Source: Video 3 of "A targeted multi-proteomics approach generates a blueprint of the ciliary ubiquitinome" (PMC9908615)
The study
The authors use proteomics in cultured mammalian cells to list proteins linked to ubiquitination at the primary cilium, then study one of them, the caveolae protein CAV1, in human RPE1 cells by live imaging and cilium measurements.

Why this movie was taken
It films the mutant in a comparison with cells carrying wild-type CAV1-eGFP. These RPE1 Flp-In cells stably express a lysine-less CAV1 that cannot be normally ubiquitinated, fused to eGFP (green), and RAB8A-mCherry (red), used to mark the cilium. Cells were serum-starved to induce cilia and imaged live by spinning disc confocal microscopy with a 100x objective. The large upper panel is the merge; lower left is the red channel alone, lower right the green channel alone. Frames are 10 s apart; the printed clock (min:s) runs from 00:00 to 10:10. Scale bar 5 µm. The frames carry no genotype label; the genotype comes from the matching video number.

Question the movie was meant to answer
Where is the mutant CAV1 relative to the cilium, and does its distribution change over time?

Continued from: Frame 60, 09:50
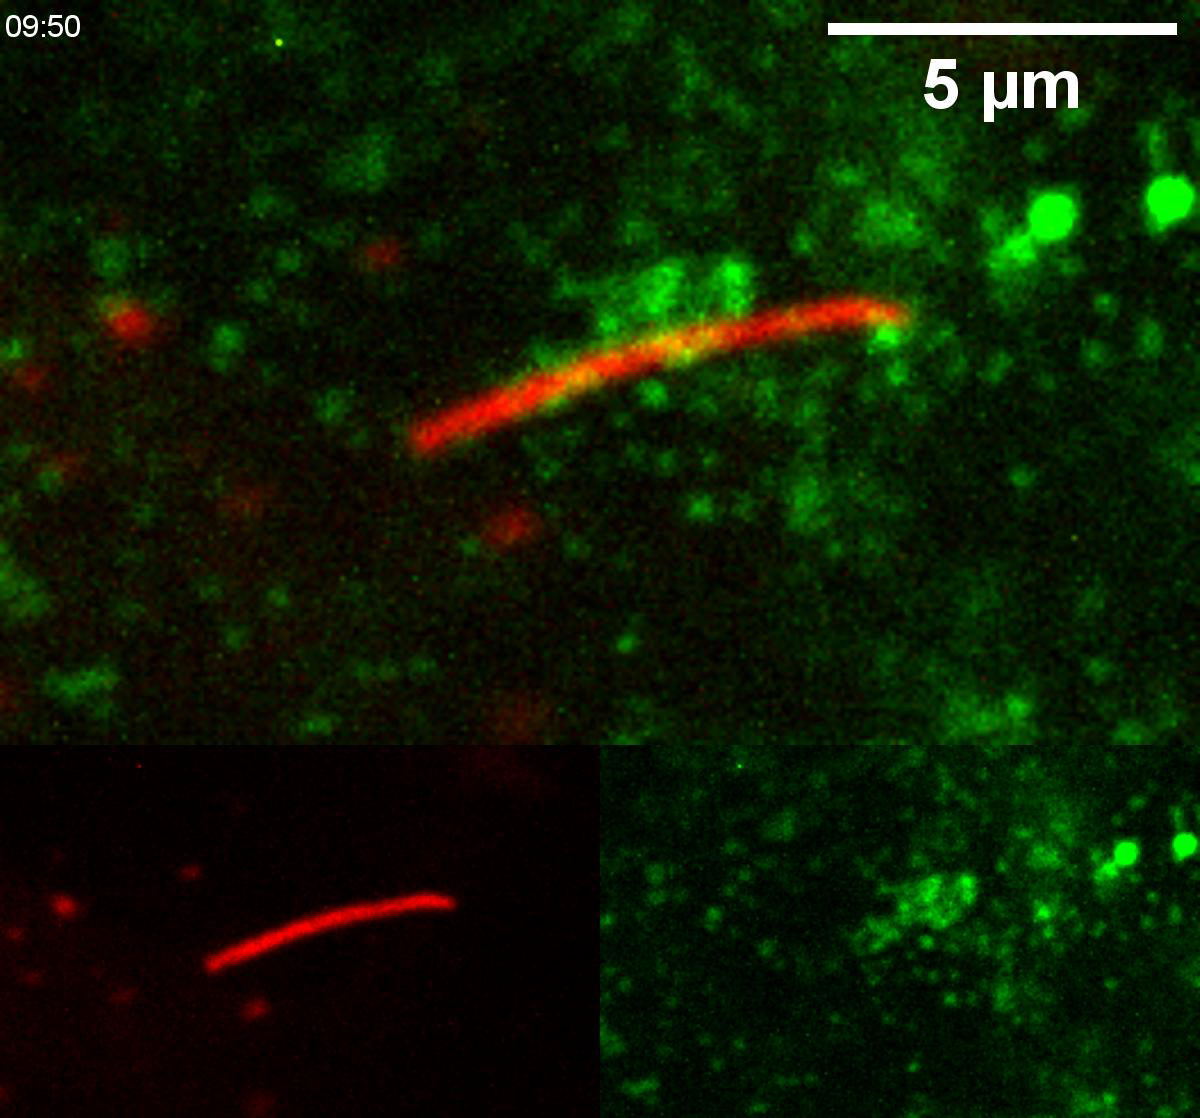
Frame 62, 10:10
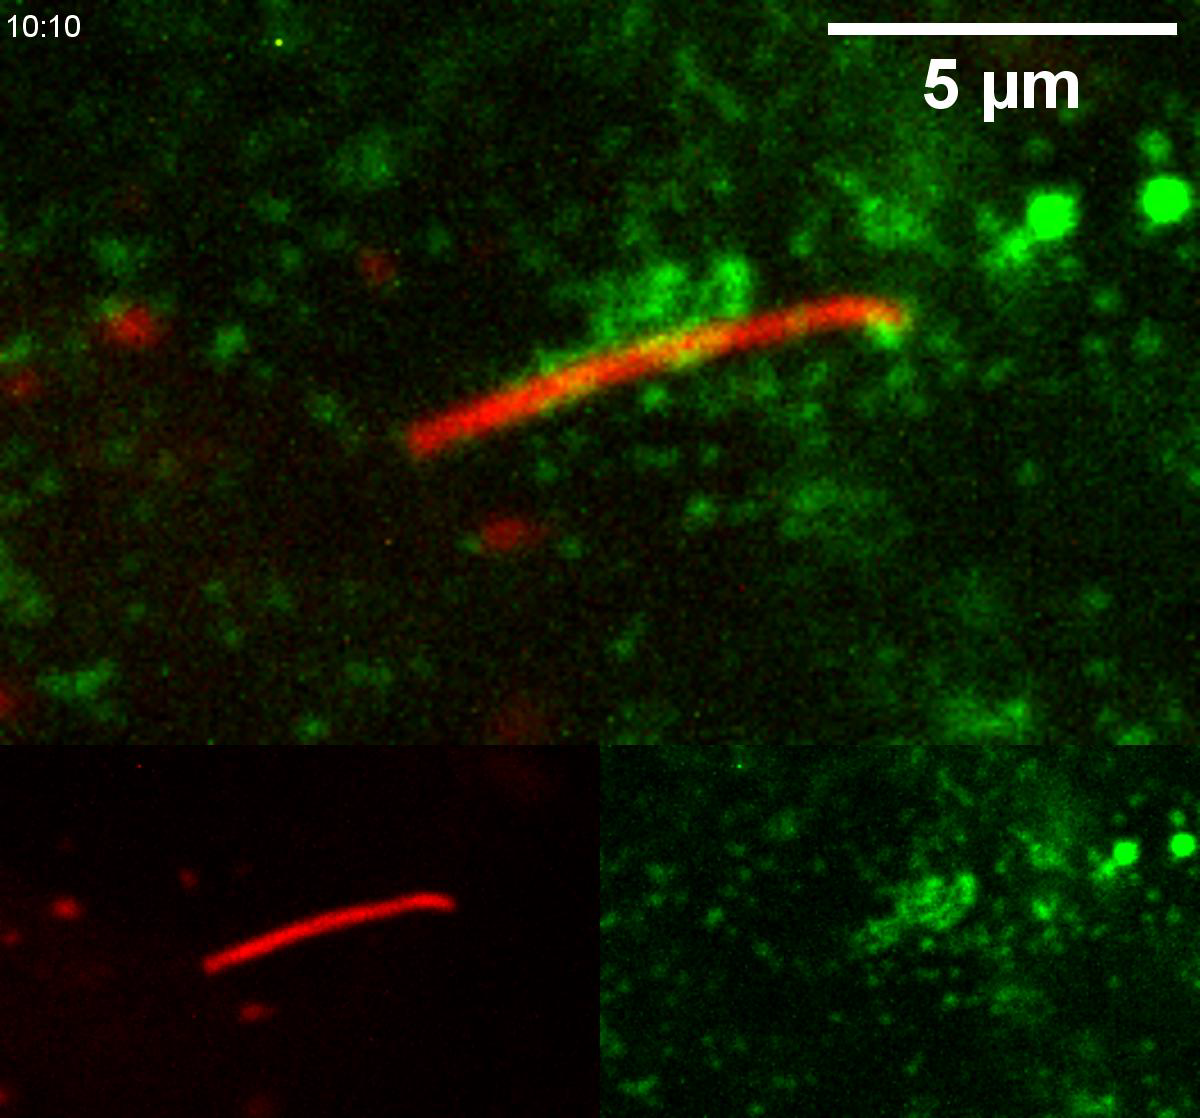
Mutant CAV1 ends the recording much as it began, outside most of the cilium and concentrated in a patch against the same stretch of mid-shaft. Over these last 20 s the patch keeps its two groups, with the gap between them less distinct, and the two bright bodies barely move. The CAV1 spot under the curled ciliary end overlaps it slightly more, which fits closely apposed membrane, though a little CAV1 within the tip cannot be excluded. The cilium shows no regrowth.

RAB8A membranes remain the mobile pool. A faint body moves about 0.5 µm farther from the cilium in 10 s, then disappears, having moved off or left focus. The body below the ciliary end elongates and nears its CAV1 spot again, still undocked.

Across ten minutes, mutant CAV1 therefore shows local rearrangement but no sustained entry into the cilium or large-scale redistribution. Whether lost ubiquitination causes this stability requires the wild-type comparison and more cells.

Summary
The primary cilium is a microtubule-cored antenna in its own membrane, and RAB8A, a GTPase that helps supply that membrane, marks its full length of about 7.4 µm. CAV1 builds caveolae. In other work, ubiquitination helps send it to endosomes and lysosomes, a route the lysine-less mutant should use poorly.

Mutant CAV1 stayed in puncta, two bright bodies and a patch beside the mid-shaft from 00:00 to 10:10. The patch contracted by 04:00, arched by 06:20 and split into two groups by 09:50. Between 02:40 and 05:00 one CAV1 focus overlapping the shaft brightened and crept about 0.7 µm along it, partly with the sliding cilium, then stayed.

RAB8A bodies were livelier. One most likely budded from an endosome (01:40-01:50), paused near the cilium, then left (04:00-05:00); none visibly docked. Depth shifts at 07:30-07:50 made many membranes fade and return together.

The cilium measured about 7.65 µm by 06:40, lost about 0.4 µm at one end within 10 s (06:50-07:00), and regained only about 0.1 µm before curling there by 09:40. Its final length resembles 00:00 only because it had lengthened slightly beforehand. True shortening is favoured, but no shed fragment was seen and tilt is not excluded.

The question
Mutant CAV1 lies mainly outside the cilium, most densely against the mid-shaft, with scattered puncta and two bright bodies beyond one end. Its large-scale distribution is stable: the patch and both bodies are recognisable at 00:00, 04:00, 07:20, 07:50 and 10:10, and CAV1 never fills the shaft. When the end piece vanished, the CAV1 overlapping it stayed equally strong, so that CAV1 was probably in neighbouring membrane.

The movie answers the question partly. Two short overlaps on the shaft (07:20, 07:50) and one at its curled end (10:10) could still be CAV1 within the cilium. Base and tip are unmarked. In the paper's two wild-type recordings, CAV1 lines both flanks of part of the shaft and caps one end, like a sheath; this mutant cell shows a one-sided patch and isolated contacts instead. With one mutant cell, that difference may be cell-to-cell variation or focal depth, and cannot be assigned to lost ubiquitination.

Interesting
First, the CAV1 patch persists beside one stretch of shaft as the cilium flexes, while one focus creeps along it at only about 7 nm/s (04:00-05:00). It could be clustered caveolae, perhaps in an incomplete ciliary pocket, or an internal membrane at another depth. In fixed RPE1 cells CAV1 is enriched at the transition zone, near the base (PMC5290278), but nothing here marks that site. I am confident of persistence and movement, not of identity. Cavin-1, EHD1 and transition-zone labelling, FRAP and correlative electron microscopy would test this.

Second, the ciliary end nearer the bright CAV1 bodies drops 0.4 µm in one step, then curls while a CAV1 spot beneath it shifts the same way (09:10-10:10). Ciliary vesicles of 350-500 nm are known (PMC9438925), so tip shedding is possible. The loss and the bending are clear; their cause and tip identity are not. Basal-body and axoneme markers with fast 3D imaging would help.

Third, RAB8A bodies linger near CAV1 spots, including one that repeatedly meets and leaves a spot below the opposite end. They may be tethered endosomes, or may only cross at different depths. I am moderately confident of repeated proximity, but not of cargo exchange. RAB11 and EEA1 markers, fast volumetric imaging and microtubule depolymerisation would separate these possibilities.

